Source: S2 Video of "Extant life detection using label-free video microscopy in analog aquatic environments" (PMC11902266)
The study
The authors take a field digital holographic microscope to extreme watery and icy sites, as stand-ins for other worlds, and test whether motion, shape and optical properties can serve as signs of living microbes.

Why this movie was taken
It is the in situ recording of sea ice brine (salty liquid held in channels in sea ice, below 0ºC) from Utqiaġvik, Alaska. It is a natural mixed sample with no stain or label. Holograms (405 nm laser) are reconstructed into grey images; this looks like an amplitude image, but the caption does not say so, nor whether it is one plane or a projection. In amplitude, chlorophyll-containing cells should look dark and many minerals bright. Particles may also move passively by Brownian motion, flow, sinking or floating. The paper calls cells under 5 µm "small" and those generally over 20 µm with visible organelles "large". The printed number runs from 0 to 300 and appears to be a frame count; acquisition was at most 15 frames per second, but the exact interval is not stated for this movie. Scale bar 25 µm.

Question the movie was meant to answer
What particles are in the untreated brine, and how does each move, if at all, compared with passive motion?

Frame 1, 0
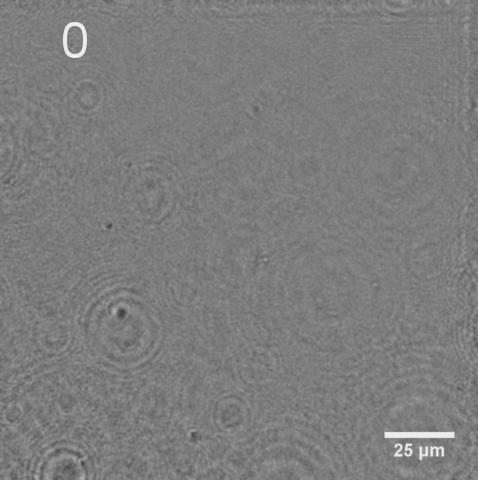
Sea ice brine is a cold, salty habitat held in channels between ice crystals, where salt rejected by freezing water collects along with bacteria, archaea, microalgae such as diatoms, other protists, and mineral or organic debris. In other sea ice work, some of these microbes swim with flagella below 0 ºC, slowed by cold and by the brine's higher viscosity, while algae photosynthesise and release sticky polymers that protect cells and bind particles. Nothing is labelled here, so identity must come from size, absorption and, above all, motion: a swimmer should hold a directed path or turn independently of its neighbours, whereas passive particles jitter or drift together.

At the start the brine is sparsely populated. A few compact dark bodies about 1.5–3 µm across lie well apart, within the paper's "small" class. The darkest, in the close-up, absorbs or scatters strongly; it could be a small pigmented alga, but a dense grain or a bacterium seen slightly out of focus could look similar. Ringed patterns around and between these bodies probably come from particles at other depths, so their width is not cell size. No large cell with organelles is evident, and one frame cannot show which particles are alive or swimming.

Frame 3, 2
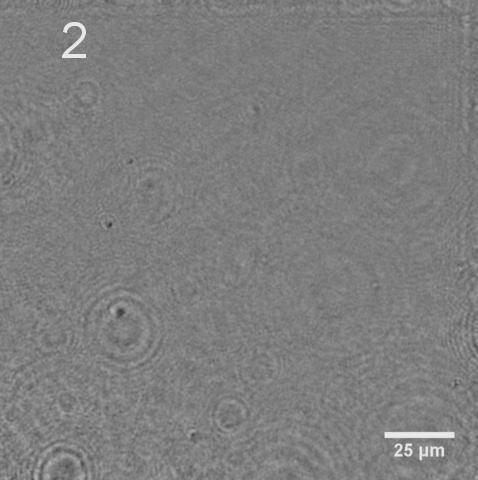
Two small bodies are now moving differently from their neighbours, the first hint of self-propulsion in this brine. The one near the right edge shifts up and left in two similar steps, about 2 µm in all. Another, left of centre, moves about 1 µm in the first step and then nearly stops, growing sharper and darker, so it probably also changed depth. The dark body below it and the darkest one stay within about half a micrometre of where they began, so the whole sample is not being carried along at one speed.

Flagellar swimming would explain a path that continues in one direction, and at 15 frames per second or slower the right-hand body's speed would be at most about 17 µm/s, reasonable for a bacterium. Two steps are too few to settle it: flow can differ with depth, and small particles take larger Brownian steps. The nearly still bodies could be grains, resting cells or cells held in polymer.

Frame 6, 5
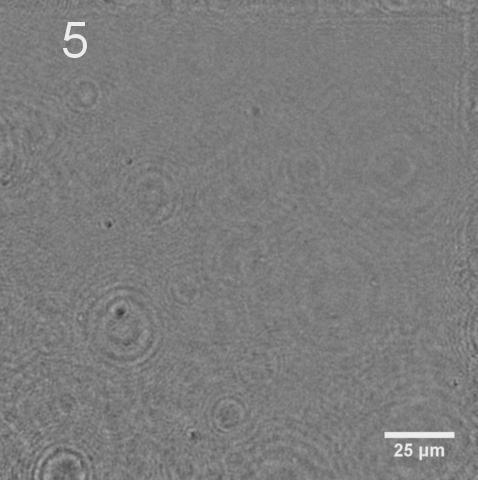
No brine particle now holds a swimming path, which weakens the earlier hint of self-propulsion. The body near the right edge advances less than about 1 µm, too little over three frames to show that its earlier up-and-left course continues. The small body left of centre also stays nearly in place while becoming paler, probably because it moved slightly in depth.

The other compact bodies, including the darkest, stay within about half a micrometre and share no direction, so neither drift nor a movement of the sample is evident here. In cold, viscous brine, a particle 1–2 µm wide should make random thermal steps of only a few tenths of a micrometre over three frames at 15 frames per second, so passive motion is enough to explain this interval.

The earlier 2 µm shift could still be a short swim followed by a pause, but local flow remains possible. Stillness does not mean death: resting, attached and non-flagellated cells would look the same.

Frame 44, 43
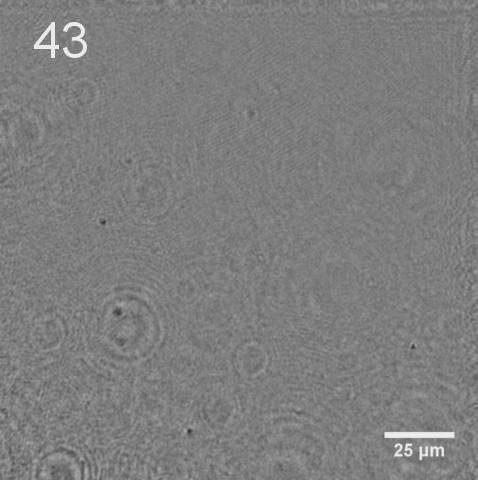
One small body now keeps a path that thermal motion cannot explain, making it the best candidate so far for a swimming cell. The body followed earlier near the right edge travels about 20 µm on its original heading, advancing throughout with somewhat uneven steps. At 15 frames per second, this is at most about 8 µm/s, whereas Brownian motion should carry a 1 µm particle only 1–2 µm. Either a small flagellate or a bacterium could swim at this pace: in Greenland sea ice brines, typical swimming eukaryotes moved at about 5 µm/s, while most bacteria in untreated brine did not swim (PMC4728210). The lack of a path by clock 5 was therefore only a short lull, and my weaker reading there needs revising.

The other compact bodies, including the darkest, shift only about 1–2 µm, mostly in a shared direction, as slow drift would produce. Because the traveller's heading roughly matches that drift, faster flow at its depth remains possible; a turn or a course against the drift would be stronger evidence. Another small dark body briefly sharpens low in the field, probably crossing the focal plane, too briefly to judge its motion.

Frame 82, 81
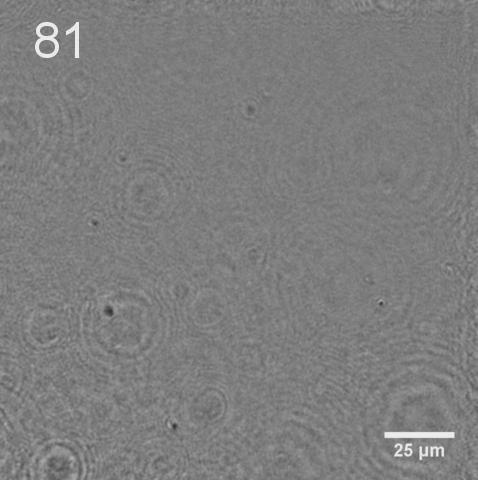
The small traveller keeps going, which strengthens the case that it is a swimming cell. It covers about another 20 µm up and left, at almost the same rate as before (at most about 8 µm/s), with no reversal or sustained stop. In this brine, random thermal motion should carry a particle of its size only 1–2 µm in that time. A run this straight would fit a bacterium whose flagella push steadily without a tumble.

The other bodies separate into slower movers. The darkest body and the small dark one above it slide about 3 µm, almost purely leftward, while the one low in the field creeps about 6–7 µm left and slightly up, probably in faster drift or as a slow swimmer. The traveller's course lies roughly 50° from the leftward drift, so my remark that its heading roughly matched that drift was too strong. Local flow at its depth still cannot be excluded, since steady, straight motion is also what flow produces.

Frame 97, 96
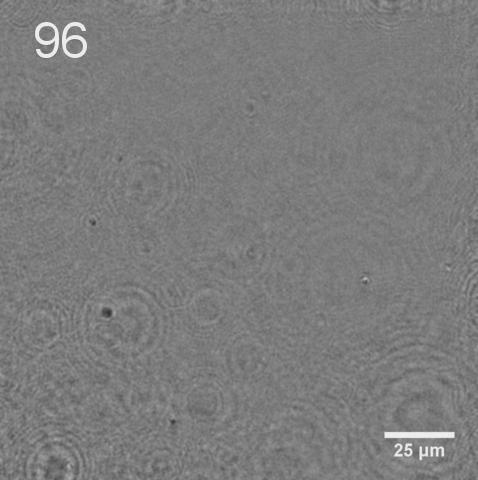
The small traveller keeps advancing up and left while most neighbours show only motion that passive processes can explain, so it remains the best candidate for a swimming cell. It covers about 10 µm (at most about 10 µm/s) with uneven steps but no reversal, whereas thermal motion should carry a particle of its size only about 1 µm. A faint body close to the right edge, not far from it, barely shifts, which argues against flow sweeping that whole region, although its depth may differ. The traveller ends where a fainter body lay earlier, so its change from a dark to a bright centre could mean a change in depth or overlap.

The darkest body and the two small ones above it slip about 1 µm, mainly leftward, as slow drift would do. The low one stops creeping left and shifts about 1–1.5 µm upward, little more than thermal motion, so the case for it as a slow swimmer is not strengthened.

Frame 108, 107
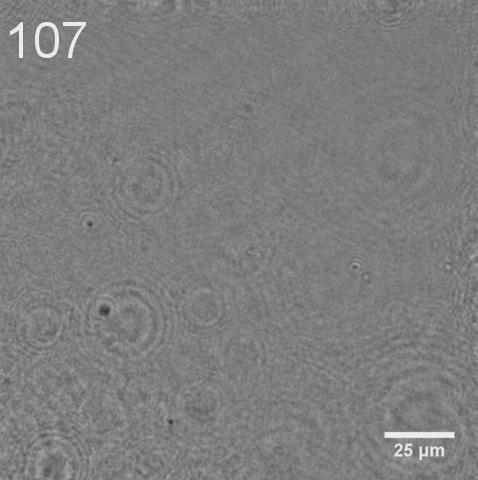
The traveller passes a nearly stationary neighbour, the best evidence yet that it swims under its own power. It separates from the fainter body it had overlapped and moves about 6 µm up and left on its established heading, at most about 8 µm/s, while the fainter body stays close to its earlier position. Thermal motion should carry a particle of its size only about 1 µm in this time. Flow strong enough to carry the traveller should also have moved the neighbour if they lie at similar depths, as their similarly compact images suggest but do not prove. The traveller keeps a bright border beside a darker core after separating, so overlap alone does not explain its changed image; it has probably shifted in depth.

The darkest body and the small one above it move about 1 µm, and the low one slips about 1 µm left. Slow drift and thermal motion can explain these shifts, though non-swimming cells may be among them.

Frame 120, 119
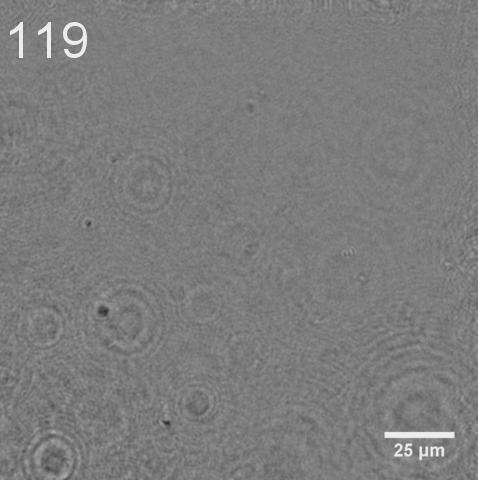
The traveller advances about another 5 µm up and left, still more than the roughly 1 µm expected from thermal motion for a particle its size, so it remains the best candidate for a swimming cell. Its average speed is lower, at most about 6–7 µm/s, with small early steps and a steeper upward course. It also fades to a faint, split pattern, most likely because it is leaving the sharply reconstructed depth, as a cell swimming in three dimensions would. Uneven flagellar thrust or local flow could explain the change in pace.

The nearby fainter body slips about 1.5–2 µm left, so some drift reaches this region, but its direction differs from the traveller's. The darkest body and the small one above it move less than 1 µm, and the low one about 1.5 µm left, as passive particles could. A larger ringed pattern near the low body becomes clearer, probably because that particle has changed depth; this alone does not show swimming.

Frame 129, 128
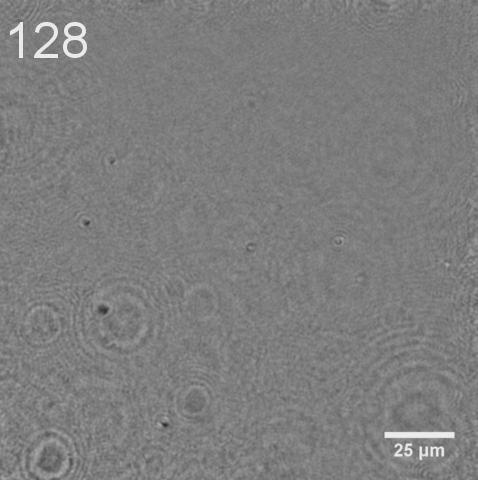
The traveller keeps its upward-left course and regains a compact image, so it has probably returned toward the reconstructed depth; the previous note's suggestion that it was leaving that depth holds only briefly. It advances about 5 µm (at most about 9 µm/s) in uneven steps, whereas thermal motion should carry a particle of its size less than about 1 µm. A flagellated cell swimming in three dimensions, with its pace or tilt varying, would explain this. Its fainter neighbour slips only about 1 µm left.

The darkest body barely moves, while the ringed particle overlapping it, which must lie at another depth, drifts about 2 µm left. Slow flow therefore probably differs with depth, which keeps local flow alive as an explanation for the traveller, though none of the drifting particles shares its steep upward heading. The two small bodies above the darkest one and the low one shift about 1 µm or less, as passive particles or resting cells could.

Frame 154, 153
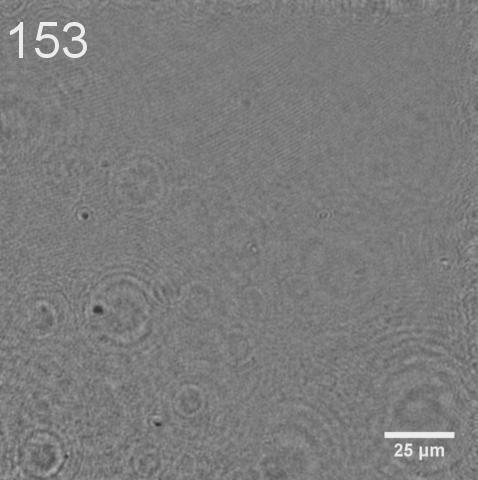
The small traveller keeps going up and left, so it remains the best candidate for a swimming cell. It covers about 11 µm at an average of at most 6–7 µm/s, slightly slower than most earlier stretches, without reversing, while thermal motion should carry a particle of its size only about 1–1.5 µm. Its image again splits and fades, so it is probably shifting in depth once more. A cell swimming along a tilted path would look like this, though a change in orientation could also contribute.

The slower particles no longer share one direction. The darkest body slides about 2 µm left and the low one about 3 µm left, but the small body above the darkest moves about 2.5 µm, mostly upward, and the large ringed particle also rises by about 2–3 µm. The earlier point that no drifting particle shares the traveller's steep upward heading is therefore weaker. Uneven flow with some thermal motion can explain these shorter shifts; the traveller's much greater, sustained advance still favours swimming.

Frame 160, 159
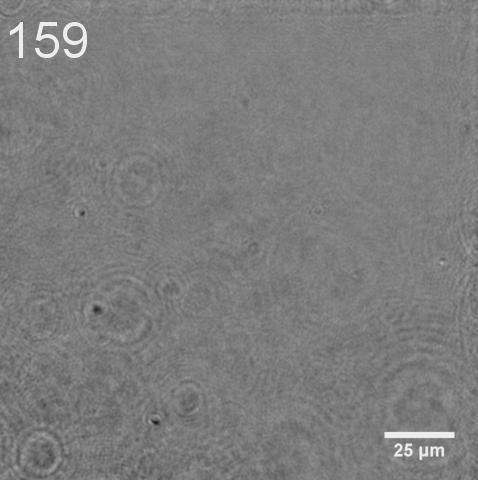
The small traveller remains the best candidate for a swimming cell, though this short interval tells swimming from flow less clearly than earlier ones. It advances about 2.5 µm up and left (at most about 6–7 µm/s), against roughly half a micrometre expected from thermal motion. Its split image closes into a faint ring, probably from a further change in depth or tilt. The fainter body it passed slips only about 1 µm, nearly straight left.

The small body above the darkest one also moves up and left, by about 1.5 µm, and the large ringed particle higher up rises by about as much. Shared upward flow in that region is the likelier cause, although weak swimming by the small body is possible; either way, the traveller's heading alone is poor evidence for swimming. The darkest body barely moves and the low one shifts about 1 µm, so flow probably differs with place or depth.

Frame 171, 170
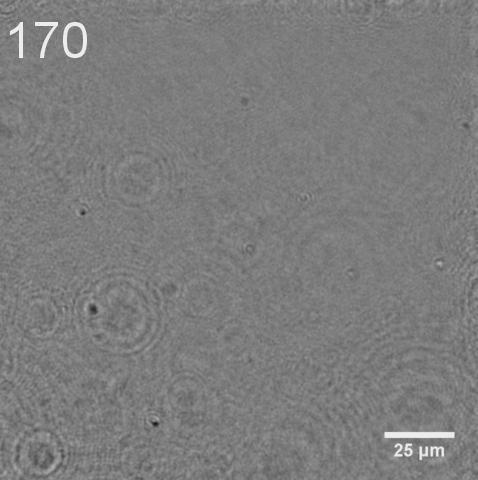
The small traveller keeps moving up and left while upward motion among its neighbours largely stops, which again strengthens the case that it is a swimming cell. It covers about 6–7 µm (at most about 9 µm/s), whereas thermal motion should carry a particle of its size only about 1 µm. Its ring becomes a short striped pattern, probably from a change in depth or tilt. The fainter body it passed slips about 2 µm nearly straight left, and another small body nearer the traveller does much the same, so drift in this region does not match the traveller's heading.

The small body above the darkest one now stays almost still, and the large ringed particle higher up barely rises. Their earlier rise was therefore brief, which weakens shared upward flow as an explanation for the traveller's long course, though flow at its own depth remains possible. The darkest body slides about 1.5 µm left and the low one hardly moves. A small ringed particle near the low one widens and fades, probably by sinking or floating away from focus.

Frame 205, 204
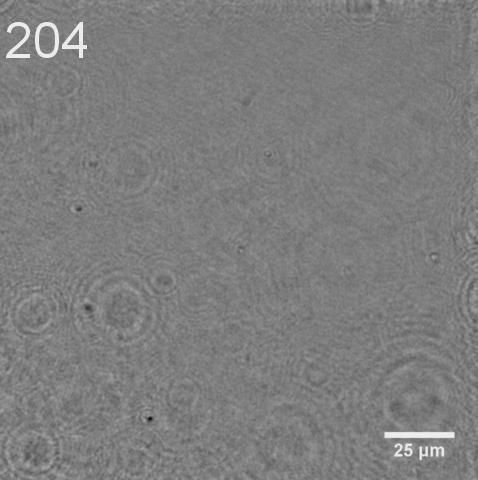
The small traveller covers another 20 µm up and left at a nearly steady pace (at most about 9 µm/s) without a turn or reversal, so it remains the best candidate for a swimming cell. Thermal motion should carry a particle of its size only 1–1.5 µm. Long forward runs like this fit steady flagellar thrust, although no flagellum can be seen.

Upward-left drift has returned among other particles: the low body and the one near the right edge move about 2–3 µm, and the large ringed particle about 5 µm. My remark that upward motion largely stops therefore held only briefly. This shared heading points to slow, uneven flow, but none of them approaches the traveller's pace, and the fainter body it passed shifts only about 1.5 µm. Faster flow at the traveller's depth is still possible.

A slow small particle beside the large ringed one sharpens and then splits in two, so the traveller's changing image is not by itself a sign of swimming.

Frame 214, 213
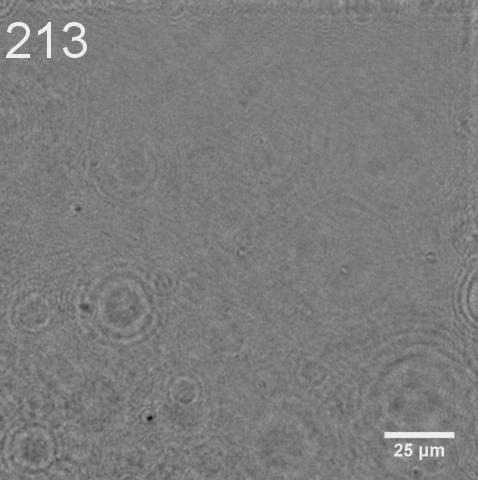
The small traveller keeps up its long run and is still the best candidate for a swimming cell. It covers about 6 µm up and left, without reversing, at up to about 10 µm/s, among its faster stretches. Thermal motion should carry a particle of its size less than 1 µm in this time. Its compact image opens into a small faint ring, probably from a modest change in depth, which passive particles show too.

The nearest small body, below the traveller, shifts less than 1 µm and not along its heading, while two others nearer the right edge slip about 1 µm left. Of the dark compact bodies, two barely move and the one against the large rings slides just over 1 µm left. Slow drift explains these, so any flow carrying the traveller would have to be confined to its depth. One ringed particle low in the field becomes clearer while another, beside the large rings, fades, probably by small vertical shifts that need no swimming.

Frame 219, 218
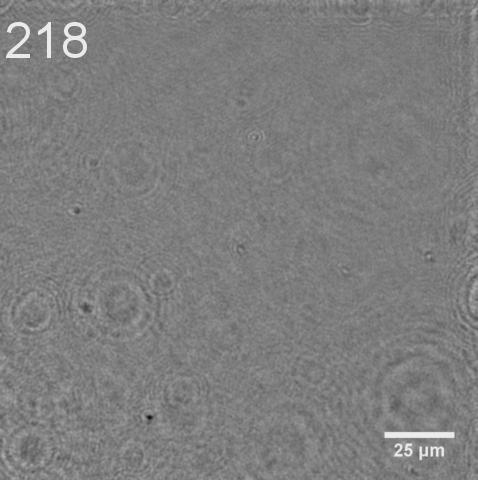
The small traveller keeps moving up and left, a little more slowly than before, so it remains the best candidate for a swimming cell although this short interval adds little. It covers about 2 µm, at most about 6–7 µm/s, against roughly half a micrometre expected from thermal motion. Over so few frames, a change from a faint ring to a sharper one can shift its apparent centre by several tenths of a micrometre, so a small drop in pace is not good evidence that the cell cut its thrust. The sharper ring fits a small depth change.

The small dark body ahead of it moves less than about 1 µm, mainly left, and the traveller closes on it.

Beside the faint ringed particle at upper left, a small dark body becomes distinct but stays in place, probably shifting in depth, which sinking, floating or thermal motion could cause. The darkest bodies and the large ringed particles shift less than about 1 µm, as slow drift would allow.

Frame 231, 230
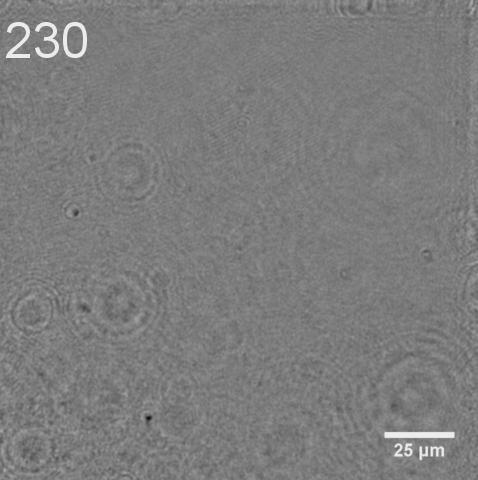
The small traveller advances throughout on its old up-left heading, slowly at first and then faster, so it remains the best candidate for a swimming cell. It covers about 6.5 µm: only about 1 µm in the first four frames (about 4–5 µm/s), then at up to roughly 10–11 µm/s, whereas thermal motion should carry it less than about 1 µm. Averaged over clocks 213–230, its speed is close to 8 µm/s, its usual pace, and similar slow stretches occurred earlier, so this is ordinary unevenness and not a stop. Varying thrust, a tilt in depth or uneven flow at its depth could all produce it.

The small dark body above it hardly shifts before fading, so the traveller closes in on a nearly stationary neighbour, from about 13 to 7 µm away. The traveller's fainter ring suggests another small depth change.

The darkest bodies hardly move and most other small bodies shift 1 µm or less; the one beside the upper-left ringed particle rises about 1.5–2 µm. Those rings become clearer while a few other particles fade, probably by small vertical shifts that passive motion can cause.

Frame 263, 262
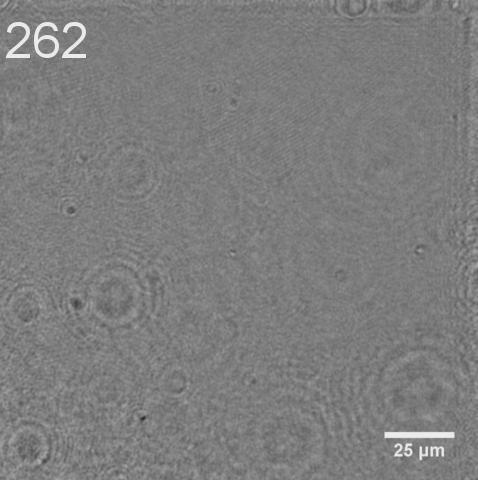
The small traveller swims on past a slowly drifting neighbour, its second such pass, which again favours self-propulsion. It closes in until the images overlap around clocks 243–252, and by clock 262 lies about 8 µm beyond it, still on the old heading. Its ringed image can be followed through the overlap, so the leading body is the traveller. It covers about 16–17 µm, at most about 8 µm/s, against 1–1.5 µm expected from thermal motion. The recording repeats identical images at clocks 232–238 and 239–242, so the apparent halts there are not rests; when each new image appears, the traveller has moved on.

The neighbour slips about 3–4 µm, mainly left, and looks compact while the traveller looks ringed. They probably lie at different depths, so flow confined to the traveller's depth is still possible.

Most other small bodies move about 2–3 µm, mainly left and several also slightly upward, while the one near the right edge moves up and left, as slow drift would produce. The low dark body becomes smaller and paler while the one against the large rings darkens slightly; depth changes are the likeliest cause.

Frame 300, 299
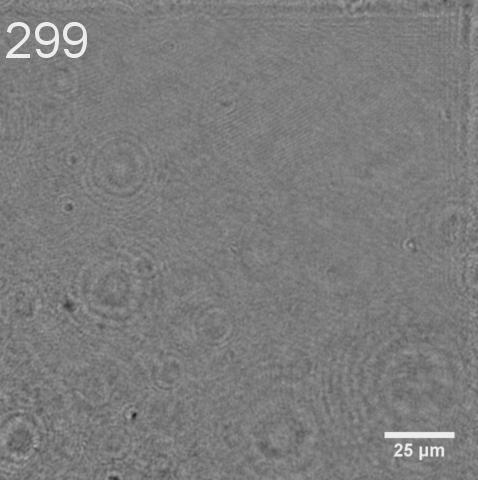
The small traveller pulls clear of its slowly drifting neighbour and stays the best candidate for a swimming cell. It starts slowly, then covers about 22 µm in all on its old up-left heading (at most about 9 µm/s on average), against roughly 1–1.5 µm expected from thermal motion. The neighbour slips only about 3 µm, nearly straight left, so the gap between them widens from about 8 to nearly 30 µm.

Most other particles again drift slowly, but not all the same way. The dark body beside the large rings and the low one each move about 3 µm left, the one near the right edge about 4 µm, and the upper-left ringed particle about 4 µm left, while the large ringed particle beside the dark body rises about 3 µm. Slow flow whose direction differs with depth would produce this.

By the end, the traveller has crossed well over 100 µm at a fairly even pace, never visibly turning. Steady flagellar swimming is the likeliest cause, but without a turn or a run against the drift, fast flow confined to its depth is not excluded. The drifters could still include living, non-swimming cells.

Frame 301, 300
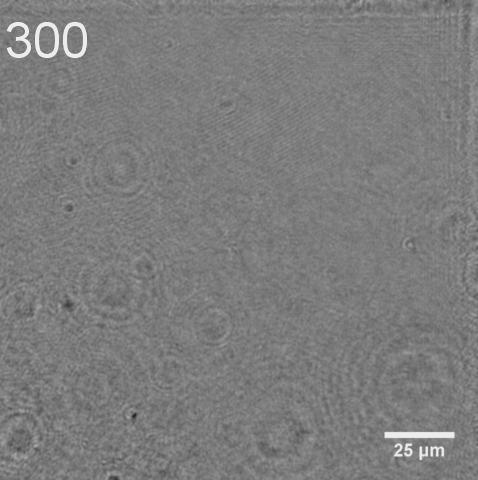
The brine does not visibly change over this single frame step. The traveller, now a faint body near the top, shifts by no more than about 1 µm. That is compatible with its established swimming pace of roughly 0.6 µm per frame at 15 frames per second, but too small and too blurred to count as new evidence. Its former neighbour, the two small dark bodies beside the upper-left rings, the low dark body and the one toward the right edge all stay within about half a micrometre, as passive particles or resting cells would over so short a time. Some rings look weaker, but a one-frame change is no larger than flicker and does not show movement in depth.

The conclusion therefore stands: one small body is probably a swimming cell because of its long, sustained course past slower neighbours, while the drifters cannot be sorted into living cells and inert grains by motion alone.

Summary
Sea ice brine is a cold, salty refuge in which free-swimming cells, non-swimming cells, polymers and mineral grains can share the same channels. Bacteria and small flagellates swim by spending energy on flagellar thrust, while passive particles only jitter, drift, sink or float. At clock 0 the brine held a few compact bodies, mostly 1.5–3 µm wide, and ringed particles probably at other depths.

One small body, starting near the right edge, moved steadily up and left. It passed slow neighbours near clocks 96–107 and 240–262, without a stop or turn; the halts within 232–242 are repeated images in the recording. From 0 to 300 it crossed about 160 µm, at most about 8 µm/s on average if recorded at 15 frames per second. Most compact neighbours moved only about 10–25 µm, mainly left and often slightly upward, while the large ringed particle beside the darkest body rose about 15 µm. The traveller is probably a swimming cell, while the others cannot be sorted into living and inert.

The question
The movie answers partly. The particles are mostly small compact bodies plus defocused ringed ones; no large cell with visible organelles was evident, and identities stay open. Frames 0, 96, 153, 218 and 300 show the traveller far outpacing its neighbours, whereas thermal motion should carry a 1 µm particle only about 3–5 µm over the whole movie. The clearest evidence is its passing slow neighbours, especially at 96–107, when both images were compact; at 240–262 they differed in focus. No second fast mover was found. The other particles, compact and ringed alike, moved at about 1 µm/s or less, in directions that differ with depth, as slow flow would produce. Without a clear turn, a run against the drift or measured depths, fast flow confined to the traveller's depth is not excluded. Drifting does not show that a particle is lifeless.

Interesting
1. The traveller's heading stays within about 20° throughout. A micrometre-sized swimmer should be turned more by rotational Brownian motion over 20 s or longer, even in viscous brine. It may be an elongated cell, a small flagellate that steers, or a particle in flow. Confidence in the straightness is high, in the cause low. Three-dimensional tracking with tracer beads or killed controls would test this.

2. The traveller's pace stays near 7–10 µm/s over two-second stretches, with only brief slower spells. In Greenland sea ice brines, most bacteria did not swim untreated, while typical swimming eukaryotes were small and pigmented and moved at about 5 µm/s (PMC4728210). A small flagellate is therefore as reasonable a guess as a bacterium. Confidence in the even pace is moderate, in the identity low. Refocusing the holograms along its track, then DNA staining and chlorophyll fluorescence, could separate these.

3. The two darkest bodies change in contrast up and down, at different times: the low one darkens near 190–200 and pales after about 240, while the one by the large rings is darkest around 80–170. Changes in depth or rotation explain this better than bleaching in 405 nm light, which should only fade a pigment. Confidence is moderate. Refocusing each body, then measuring chlorophyll fluorescence, would test this.

